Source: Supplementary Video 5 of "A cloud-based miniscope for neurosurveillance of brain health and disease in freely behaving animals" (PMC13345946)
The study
The authors built a small head-mounted microscope (CloudScope), operated over the internet, to image neuronal activity, blood flow, blood volume and oxygenation in the brains of mice, and applied it to healthy, seizure and brain tumour models.

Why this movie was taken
It demonstrates the high-speed, single-channel 'livestream' mode. A C57BL/6J mouse (animal M4, per the methods) was given a virus carrying the calcium sensor GCaMP6s (fluorescence rises with calcium in neuropil and neuronal cell bodies) and a glass window over the right motor and somatosensory cortex. One panel shows the fractional fluorescence change (ΔF/F); colour runs from black/blue (-10%) through purple and orange to white (+20%). Images are 128 × 128 pixels (about 25 µm per pixel), acquired at about 19 frames per second and resampled to 50 ms, over about 10 min; the file appears to show only some time points. Clock in seconds; scale bar 1 mm. The animal's behaviour during this recording is not stated.

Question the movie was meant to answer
How does the GCaMP6s signal vary across the imaged cortex and over time when sampled at high speed?

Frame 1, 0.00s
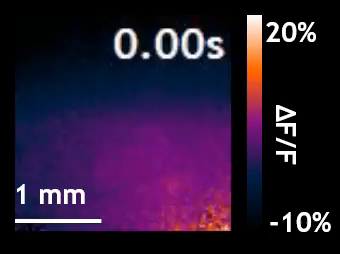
The system is the right motor and somatosensory cortex of a mouse whose neurons carry GCaMP6s. When these cells fire, voltage-gated calcium channels open, and receptor-driven entry adds calcium at active synapses. GCaMP6s binds that calcium and brightens, then dims as pumps and exchangers clear it. At roughly 20-25 µm per pixel, each point pools many dendrites, axons and cell bodies, so the signal reports population activity rather than spikes. Sampling every 50 ms is faster than GCaMP6s itself, which in other work takes hundreds of milliseconds or more to decay. The recording therefore asks how such population activity is distributed across the cortex and how it changes.

At the start, the signal is uneven: one side of the window lies at the -10% floor, while most of the other half sits about 2% above baseline. The border runs almost straight across the whole width and follows no vessel, so incomplete exposure as recording begins is at least as likely as a real activity gradient. The highest values, around +10% or more, are in one corner, but their speckle probably reflects noise where baseline fluorescence is weak. One frame cannot show whether the gradient is a passing event or a persistent state.

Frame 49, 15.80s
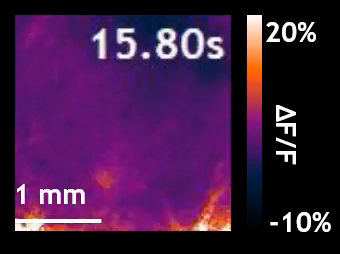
Cortical neurons over much of the window raise their shared calcium level in the last second or so of this interval, after about 14 s of quiet. The opening gradient is gone by 1.30 s, so it was probably a start-up artefact rather than neural activity. GCaMP6s then stays within about 2% of zero everywhere and surface vessels cannot be made out, so this quiet spell probably lies close to the reference against which later change is expressed. Between 14.50 and 15.80 s central cortex goes from about 0.5% to 3%, while one corner stays near or below baseline. This spread is consistent with networks coupled by long-range cortical and thalamic connections, perhaps recruited by movement or arousal, though behaviour is unknown.

A focus about 0.2 mm wide appears in the same step at about 8%, probably a local group of neurons more active than its surroundings. The two brightest corners strengthen too, but their speckle and edge position suggest weak baseline fluorescence or motion. Haemoglobin changes could also shape the broad rise.

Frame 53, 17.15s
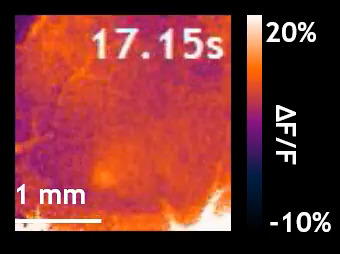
Neurons across most of the window have joined a strong, shared calcium rise, taking GCaMP6s in central cortex from about 3% to 9% in 1.35 s. Even the corner that lagged below baseline is now about 7% above it. Such speed and breadth suggest many neurons firing together, probably through a common cortical, thalamic or arousal-related drive. Functional hyperaemia alone is a poor explanation, because extra blood absorbs light and would normally dim the fluorescence.

The rise is not uniform. The small focus persists in place, now at about 13%, inside a stronger patch about 0.5 mm wide, which fits a local population more strongly recruited than its neighbours. Cortex along one side gains less and reaches only about 7%.

Thin branching lines now faintly cross that weaker side, probably surface vessels exposed by slight brain movement or a change in vessel width. Movement may therefore accompany the event and inflate the saturated corners, which remain unreliable.

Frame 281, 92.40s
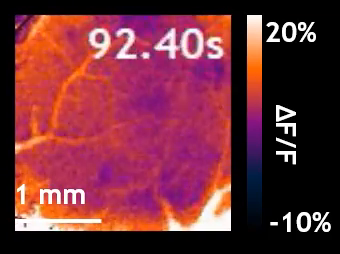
Cortical neurons hold the widespread calcium rise for about 20 s and then come down unevenly, without returning to the opening level. GCaMP6s stays near 9-10% in central cortex until about 37 s, with a brief window-wide peak at 25.10 s that reaches 13% centrally and about 17% toward the lower edge. At 29.00 s a region more than 1 mm across still holds 10-12%, while neighbouring cortex is near 7%. Central cortex falls to about 5% by 50 s, then fluctuates around 6-8% to 92.40 s. This outlasts GCaMP6s decay, so it probably reflects changing population activity or arousal, with slow haemodynamic changes mixed in; bleaching alone would not rebound.

The former focus reverses at the same site, to within about 0.05 mm. It is weaker than its surroundings by 42.20 s and lies near 2-3% at 67.30 s. Cells there may have denser GCaMP6s expression, giving larger swings, or local inhibition may quiet them.

The branching vessels barely stand out at 17.15 s, then climb to about 3% above tissue by 42.20 s and stay elevated. Such gradual growth fits narrowing, which reduces absorption by blood, but paired bright and dark edges on some vessels up to 42.20 s suggest brain displacement too.

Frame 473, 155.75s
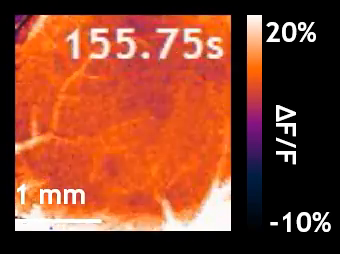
Cortical neurons keep a raised, restless calcium level rather than declining slowly, and end the interval with a window-wide burst. GCaMP6s in central cortex hovers around 7%, swinging between about 5% and 9%. One shared dip stands out: at 101.60 s the signal halves from 7% to 3.5% within 1.3 s and is back by 102.95 s, which fits a brief pause in common drive. At 155.75 s it jumps from 6.5% to about 11%, again within 1.3 s. The breadth and speed fit a shared cortical, thalamic or arousal-related drive, and the vessel-crossed side, weakly recruited in the first event, now reaches about 10%.

The large branching vessels brighten by about 3% along with the tissue, so the step is not confined to cortex between vessels. Fluorescence scattered from tissue beneath them, narrowing or slight displacement could each explain that.

Small dim patches, including the site of the former focus, brighten nearly to the level of their surroundings. That site has stayed dimmer since about 42 s, so dense expression that simply gives larger swings is not enough; local suppression or altered blood absorption may contribute.

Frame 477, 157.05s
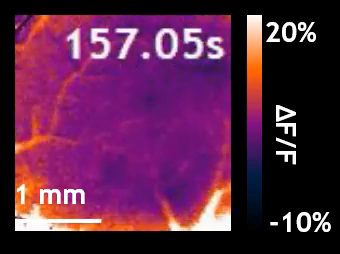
Cortical neurons end their second shared event almost as quickly as it could be seen. GCaMP6s in central cortex falls from about 11% to 4.5% in 1.3 s, below the 6.5% it held just before the jump, so the whole burst lasted less than about 2.7 s and ended in an undershoot. Calcium clearance and GCaMP6s decay from other work could fit this pace if synchronous firing stopped abruptly, perhaps because the shared drive ended or inhibition took over. The first event left a much longer elevation, so this one was a briefer burst.

The fall is graded across the cortex: about 7% near the lower vessel, 6% in the centre and only 3-4% on the side where the large vessel trunk enters. A uniform flicker of the light would not give that pattern, so differing neural engagement is likelier, though movement can contribute.

The large branching vessels dim with the tissue and lose some contrast, yet stay above it, which leaves a slower vascular or positional change underneath. The dim patches drop to about 2-3%, at least as far as their neighbours, so they follow the shared event with a slow offset, perhaps from blood absorption or local bleaching.

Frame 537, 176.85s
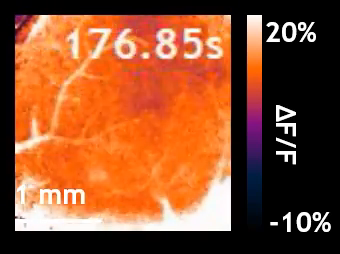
Cortical neurons enter a third window-wide calcium rise after about 20 s of ordinary fluctuation. The undershoot at 157.05 s is over by 158.40 s, when GCaMP6s in central cortex is back near 7%. It then swings between about 5.5% and 8.5%, with the vessel-trunk side 1-2% higher, until it jumps from 7% to nearly 13% between 175.55 and 176.85 s. There is no slow build-up before this jump, which fits another abrupt burst of shared drive, about as high as the brief peak at 25.10 s.

This time the vessels rise with the tissue, to about 15-18%, and the saturated edges widen. Movement or vessel narrowing, which arousal can cause in other work, may therefore inflate the event.

A small focus at about 15% lies on the flank of the dim patch that formed where the first-event focus had been, roughly 0.1 mm away. Because displacement is possible in this step, it may be a neighbouring cell group or the same one shifted. That dim patch now blends into its surroundings, as does the one near the lower vessel, whereas the more central patch still lags at 9-10%, so these patches do not share one fixed offset.

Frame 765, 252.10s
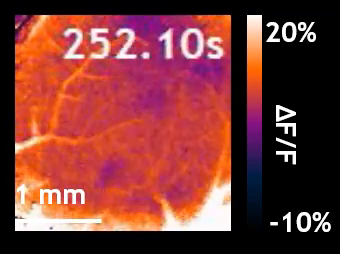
Cortical neurons first surge again, then lose the shared calcium elevation over about 15 s and settle on a raised plateau. GCaMP6s slips slightly, then peaks at 180.80 s at about 15% in central cortex and 17-19% on the side away from the large branching vessels. At 178.20 s one large vessel carries a dark edge, so brain movement accompanies this surge and may inflate it. Central cortex falls to about 10% by 190.05 s and 7% by 196.65 s, rebounds near 10% around 201-206 s, then fluctuates around 8% to 252.10 s, so there is no separate late recovery. Such pacing exceeds indicator decay, so declining activity or arousal, mixed with changing blood volume, probably sets it.

The small focus is gone and the dim patch beside it returns, near 7% at 190.05 s and 3-4% at 227.00 s. Its fall exceeds its surroundings', which argues against a fixed offset or bleaching and fits local inhibition or a local rise in blood volume absorbing light.

The large vessels fall in absolute level but stand further above the tissue than before the event, by about 4-5% around 190-200 s against 2%. Lasting narrowing after an arousal would do this, as would a changed position.

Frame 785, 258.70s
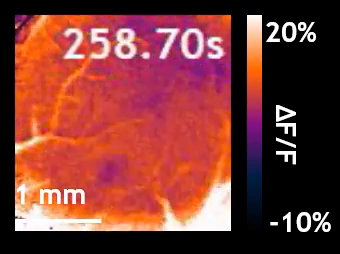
Cortical neurons are fluctuating over about a second, with different regions partly out of step, rather than making another window-wide jump. GCaMP6s in central cortex falls from about 9% to 7% by 253.40 s, and further, to 5-6%, near the lower vessel, while cortex beside the large branching vessels barely changes. It partly recovers, then dips again at 256.05 s, now mainly near the lower vessel. By 258.70 s that area is back at 9-10%, while cortex toward the opposite edge stays near 6-7%. These uneven swings suggest locally driven activity on top of any shared arousal signal.

The population near the lower vessel swings most, and its darkest part goes from about 7% to 3%, back to 6%, down again and then to 9%. The large vessels barely change, and thin vessels stand out when the tissue dims. This pace and local contrast favour synaptic drive and inhibition over bleaching or slow blood-volume change, although fast haemodynamics could contribute.

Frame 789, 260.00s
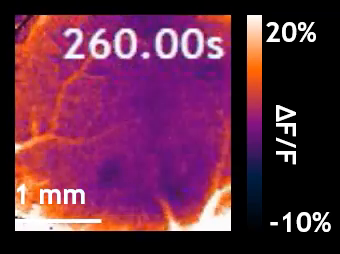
Cortical neurons across most of the window now lose calcium together, so the out-of-step fluctuations give way to a shared dip. GCaMP6s in central cortex falls in 1.3 s from about 9% to 5%, a pace somewhat slower than the end of the second event. Cortex toward the opposite edge, already lower at 258.70 s, drops by about 3%, so the regions converge only slightly. A brief pause in shared drive, with calcium then cleared from many cells at once, would fit, but only the endpoints are seen here.

The population near the lower vessel again swings most; its darkest part falls from about 9% to 2%, which supports slightly stronger local coupling to these fluctuations. The dim patch falls about as far as its neighbours, so its offset holds over this short step even though it varied over longer ones.

Cortex beside the large vessel trunk dims least, by about 2%. The vessels dim too, and the saturated edges shrink, so slight brain movement or more blood absorption probably adds to the fall.

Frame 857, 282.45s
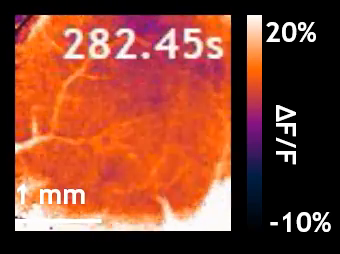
Cortical neurons regain their shared calcium quickly and then keep fluctuating, rather than rebuilding it slowly. GCaMP6s in central cortex is back from 5% to about 8% by 261.35 s, then swings between roughly 7% and 10%, with peaks near 9-10% at 262.70 and 274.55 s and nearly 11% at 282.45 s. The dip at 260.00 s was therefore a pause of about a second, and bursts and pauses of shared drive on a steady raised level fit better than a rising floor.

The population beside the lower vessel dims to about 4-6% at 271.90 s while central cortex stays near 8%, then rejoins both later peaks. Local inhibition or a local blood-volume increase may sometimes override the shared drive there.

The dim patch stands out less at the peaks than in the dips. Cortex near the edge farthest from the lower vessel stays lower than the centre throughout. Fine vessels near the lower vessel stand above the tissue at 282.45 s, so vessel narrowing or movement may add to the final rise.

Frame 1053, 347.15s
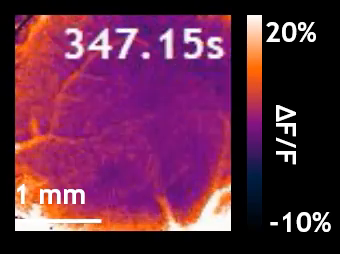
Cortical neurons hold their raised level for about 50 s, then begin a slow decline together with a loss of vessel contrast. The peak at 282.45 s lasts no more than a second or so, since GCaMP6s in central cortex is near 8% by 283.80 s. It then fluctuates between about 7% and 10% until 331 s, with its highest peaks, near 10.5%, at 328-331 s. From about 332 s the level sinks, to 6-7% by 340 s and 5.5% by 347.15 s. Quieting of the shared drive would fit, but added blood absorption would dim the signal at the same pace.

The dim patch and cortex beside the lower vessel sit about 2% below the centre at 303.60 s and only 1-2% below it at 347.15 s, so their contrast does not simply grow when the cortex dims. Short bright streaks near the lower vessel at 326.00-336.60 s follow fine vessels, so they are probably vascular rather than a spared cell group.

The large branch stands about 3% above its surroundings until about 331 s and only about 1% by 347.15 s, and the saturated edges shrink. Gradual vessel widening, with more haemoglobin absorbing light, fits both changes; slow displacement is the alternative.

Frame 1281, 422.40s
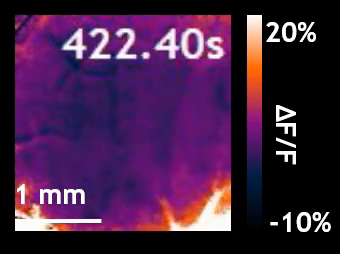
Cortical neurons first alternate between strong shared swings and pauses, and then vessels and tissue dim together. Between 350 and 375 s GCaMP6s in central cortex jumps to 9% at 351.10 s, drops to 4% in 1.3 s, and falls as low as 2% at 357.70 s between rebounds to 6%. These are the largest rapid fluctuations so far, and they fit bursts and pauses of common drive. The signal then steadies around 6-8%. By 409.20 s cortex on the large-vessel side has slipped to 5-6%, while the opposite side holds 8% and the tissue near the lower vessel reaches 9-10%. From about 411 s nearly the whole window sinks, reaching about 1% by 422.40 s.

The branch's brightness relative to tissue, already small after 350 s, vanishes by about 415 s, and parts of it become faint dark lines. Vessel widening, with more haemoglobin absorbing light, would explain this; paired edges on the trunk point to slight displacement as well. The earlier vascular or positional shift is therefore reversible. A change of arousal state could alter drive and vessels together: in other mice pial arteries dilate in REM sleep and constrict on waking (PMC9941497). Sleep is only a guess here, because behaviour is unknown.

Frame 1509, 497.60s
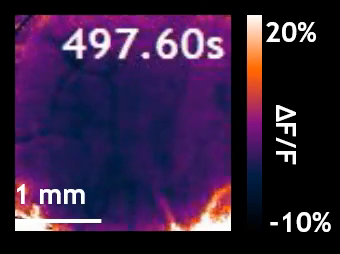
Cortical neurons settle into a low and unusually quiet state, broken by a slow regional rise rather than a window-wide burst. GCaMP6s in central cortex sinks from about 1% at 422.40 s to -3.5% by 455-466 s. Meanwhile the change from one sample to the next, 1.3 s later, shrinks to about 0.4%, against more than 2% at 350-375 s. Loss of strong synchronous bursts would explain that; a steady instrument flicker would not disappear. The level then recovers to around 0% by 472.55 s.

Cortex on the side away from the large branching vessels climbs further, to about 4-6% by 485.75 s, while the vessel side stays near -1%. Most of that gain is lost by 497.60 s, with central cortex near -1%. The rise fits a local network recruited without the shared drive. However, the neighbouring saturated edge strengthens with it, so movement or reduced blood absorption may add to it.

The branching vessels remain faint dark lines or blend into the tissue, much as they did in the opening seconds when no vessels showed. A sustained rise in blood volume or a lasting return toward the opening position fits. Quieter neurons and some bleaching could also lower the floor, though the partial recoveries rule out bleaching alone.

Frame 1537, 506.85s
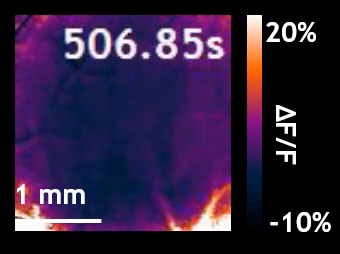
Cortical neurons remain in the low-signal state, with small fluctuations and no window-wide burst. GCaMP6s in central cortex stays near -1 to -2%, apart from a lift of about 1% at 500.25 s that is gone by 501.60 s. That is close to the ordinary variation here, so at most it is a weak version of the earlier shared drive. No strong burst appears for about 9 s, sampled every 1.3 s, which makes missed large events less likely, though not impossible.

Cortex away from the large branching vessels keeps a slight advantage, near 1-2%, so the regional gain of 485.75 s left or sits on a lasting difference. A small dim patch at that edge fades into its surroundings by the end, perhaps as local inhibition or blood absorption eases.

The branching vessels stay faintly dark and the saturated edges hold their shape, supporting a sustained blood-volume or positional shift. Low arousal could also contribute, but behaviour is unknown.

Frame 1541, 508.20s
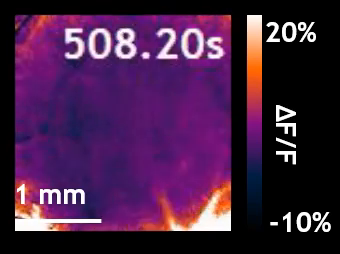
Cortical neurons break the low-signal state with a window-wide calcium rise, showing that shared drive can still recruit them from this floor. GCaMP6s climbs from about -1.3% to 1.6% across central cortex in 1.35 s. The step of about 3% is roughly half of the first event's 6%, so recruitment is real but weaker, and it starts from a lower level. A slow vascular, positional or bleaching offset beneath the fast activity would explain that level, together with reduced drive.

Recruitment is uneven. Tissue near the lower vessel and the former dim patch gain about 4%, central cortex about 3%, and the outer cortex on the vessel-trunk side only about 1.5%. A small focus beside the lower vessel, barely visible before, reaches about 5%, probably a more strongly recruited local group, although a short vessel segment is possible.

The lower vessel itself brightens more than the tissue, by about 5%, so slight movement or reduced blood absorption probably adds locally. Most dark branching vessels lose contrast as the tissue brightens, but they do not turn bright again, so the slower shift has not clearly reversed.

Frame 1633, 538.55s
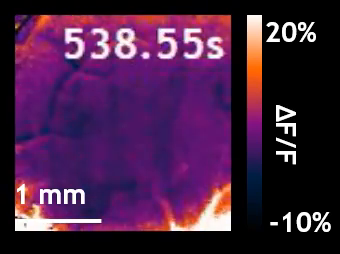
Cortical neurons rise and fall once more, sink to an even lower floor, then return to a window-wide elevation. After 508.20 s, GCaMP6s in central cortex drops to about -0.5% by 513.45 s and climbs to 2.7% at 516.10 s, slightly higher than the rise at 508.20 s. It then sinks to about -4% by 533-535 s. That fall takes almost 20 s and far outlasts indicator decay, so it probably reflects falling drive or arousal with rising blood absorption. Cortex away from the large branching vessels stays highest, near 1.5-2% at 522.70 s, before falling to about -1%, which fits a local network still partly active or a lasting offset.

The return begins by 537.20 s, at about -2%, and reaches 1.5% at 538.55 s, so the cortex gains more than 3% in the last 1.3 s. It again shows that a low floor does not mean unresponsive neurons, and bleaching alone cannot explain it.

The branching vessels stay dark and sharpen as the tissue brightens, supporting a signal mainly in tissue. However, newly bright edges beside them suggest brain displacement accompanies the rise and may inflate it.

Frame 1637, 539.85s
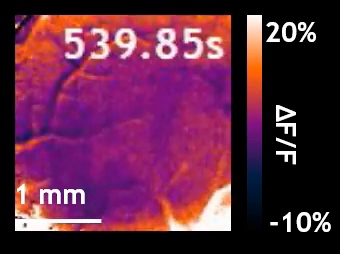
Cortical neurons strengthen the window-wide calcium rise that had begun by 537.20 s, with GCaMP6s climbing from about 1.5% to 5.5% across central cortex in 1.3 s. From the floor near 533 s the total gain is about 9%, so the shared drive still appears able to recruit these cells strongly late in the recording.

Recruitment is uneven. Central cortex and the side away from the large branching vessels each gain about 4% in this step, whereas cortex around the vessel trunk gains less, about 2-3%, and lags further behind when measured from the floor. The opposite side looks brightest, at 6.5-7%, mainly because it was already higher during the low state. The trunk side also moved least in several earlier events, so weaker coupling there, or local blood absorption, is a better reading than a new leading network.

Brain displacement probably contributes, since the dark branching vessels gain bright edges along one side, a thin bright line extends from them into central cortex, and the saturated corner fills in. The small focus near the lower vessel now lengthens into an oblique streak, so my "local group" of neurons may instead be a vessel segment.

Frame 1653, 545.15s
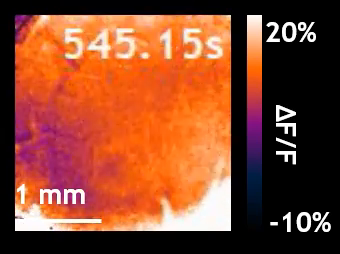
Cortical neurons keep building the shared rise over about 5 s, taking GCaMP6s in central cortex from 5.5% to 11%, below the third event's peak of about 15%. The side away from the large branching vessels looks furthest ahead, at about 9% by 541.20 s and 14% by 545.15 s, with a fairly clear border. Much of that is its earlier offset: measured from the floor near 533 s, central cortex and that side have both gained about 10% by 541.20 s and 15% by 545.15 s. A common drive recruiting both together therefore fits better than one region leading, although the far side does gain about 1% more in the last step.

The clear exception is cortex around and below the vessel trunk, which reaches only 7-8%. Weaker coupling, local inhibition or greater blood absorption could hold it back.

The vessels remain sharp, with bright edges, until 543.80 s, then largely fade during the last step as the saturated corner spreads. Brain displacement or reduced blood absorption probably inflates that step.

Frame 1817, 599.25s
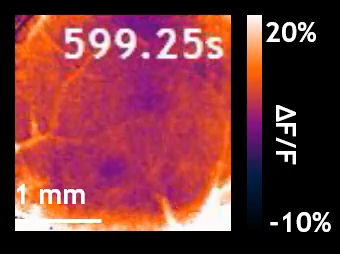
Cortical neurons carry the shared rise to a plateau as high as the third event's peak, then lose it gradually. GCaMP6s reaches about 15% in central cortex by 554.40 s and holds 14-15% until about 561 s. It reaches 17% on the side away from the large branching vessels and nears saturation around the lower vessel. The signal then falls to roughly 11% by 572.85 s and 7% by 599.25 s, with swings of 1-2% along the way. This is far slower than indicator decay, so waning drive or arousal, plus blood refilling the tissue, probably sets the pace. Quieting is uneven: a central patch and the dim patch near the earlier focus emerge by 572.85 s and end near 5%, while the opposite side stays slightly brighter.

The climbing branch is still dark or indistinct at 550.40 s, brightens by 554.40 s, is a clear bright line by 557.00 s, and stays above the dimming tissue. Vessel narrowing after an arousal would take seconds like this, and in other mice arterioles constrict within a few seconds of waking from REM sleep (PMC7758068); here that state is only a guess, and brain displacement remains possible. The shift I called sustained thus reverses, and tissue ends well above the late floor, so bleaching contributed little to it.

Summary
Cortical neurons admit calcium when they fire. GCaMP6s brightens with it and dims as calcium is cleared, so each point reports a local population, filtered by blood absorption and movement. After an opening-frame artefact and about 14 s of quiet, neurons across most of the window raised calcium together at 15.80-17.15 s (to about 9%, with a brief 13% at 25.10 s). They stayed raised, around 7-8%, for over five minutes, with rapid shared swings: a dip at 101.60 s, a burst of under 3 s at 155.75 s (11%), a larger event at 176.85-180.80 s (15%) and strong alternation at 350-375 s (2-9%). Shared drive from cortex, thalamus or arousal systems probably coordinated them. Vessel contrast and the tissue signal began to fall from about 332 s. From 411 s the tissue sank to about -3.5% by 460 s and rapid swings became small. Modest rises at 508.20 and 516.10 s showed cells could still be recruited. From 537 s the signal climbed to about 15% by 554-561 s, then fell to about 7% by 599.25 s, so bleaching cannot explain the low spell.

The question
The movie answers this partly. The signal combines window-wide rises and falls within one to two seconds, drift over tens of seconds and smaller regional differences. The pairs 15.80/17.15 s, 155.75/157.05 s and 258.70/260.00 s show the fast shared changes; 347.15, 422.40 and 599.25 s show the drift; 253.40-258.70 s and 485.75 s show regions out of step. The file itself holds a frame only about every 0.33 s, and the frames compared here are 1.3 s apart, so they cannot show what 50 ms sampling adds or how activity spreads at onset. Without a haemodynamic reference or behaviour, the neuronal share of each change stays uncertain; in other work, haemoglobin-related changes in an activity-independent fluorophore were often as large as those of activity sensors (PMC12119086).

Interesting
The branching vessels change with the slow state. They are invisible in the first 14 s, brighter than tissue from about 20 s to 400 s, level with it or faintly dark from about 415 s, and bright again from about 555 s. Strong rapid swings come before the dim, quiet spell, and a large rise ends it. One guess is sleep followed by waking: in other mice arteries dilate in REM sleep and constrict on waking (PMC9941497, PMC7758068). Displacement could also contribute. I am confident of the sequence, not its cause. EEG, muscle recording, blood-volume imaging and motion registration would test it.

A dim patch recurs where a focus first flared at 15.80 s, nearly blends in around 176.85 s, and is present again at 599.25 s. Local inhibition, different expression or buried vessels are possible. I am fairly sure it recurs and unsure why. Histology, two-photon imaging and interneuron silencing would help.

Cortex around the vessel trunk follows the shared swings with only about 0.6 of the central amplitude and gains about half as much by 545.15 s. Weaker coupling, background light or blood absorption could explain it. My confidence in the difference is moderate. Full-rate, haemodynamically corrected maps with behaviour and pupil tracking would test it.

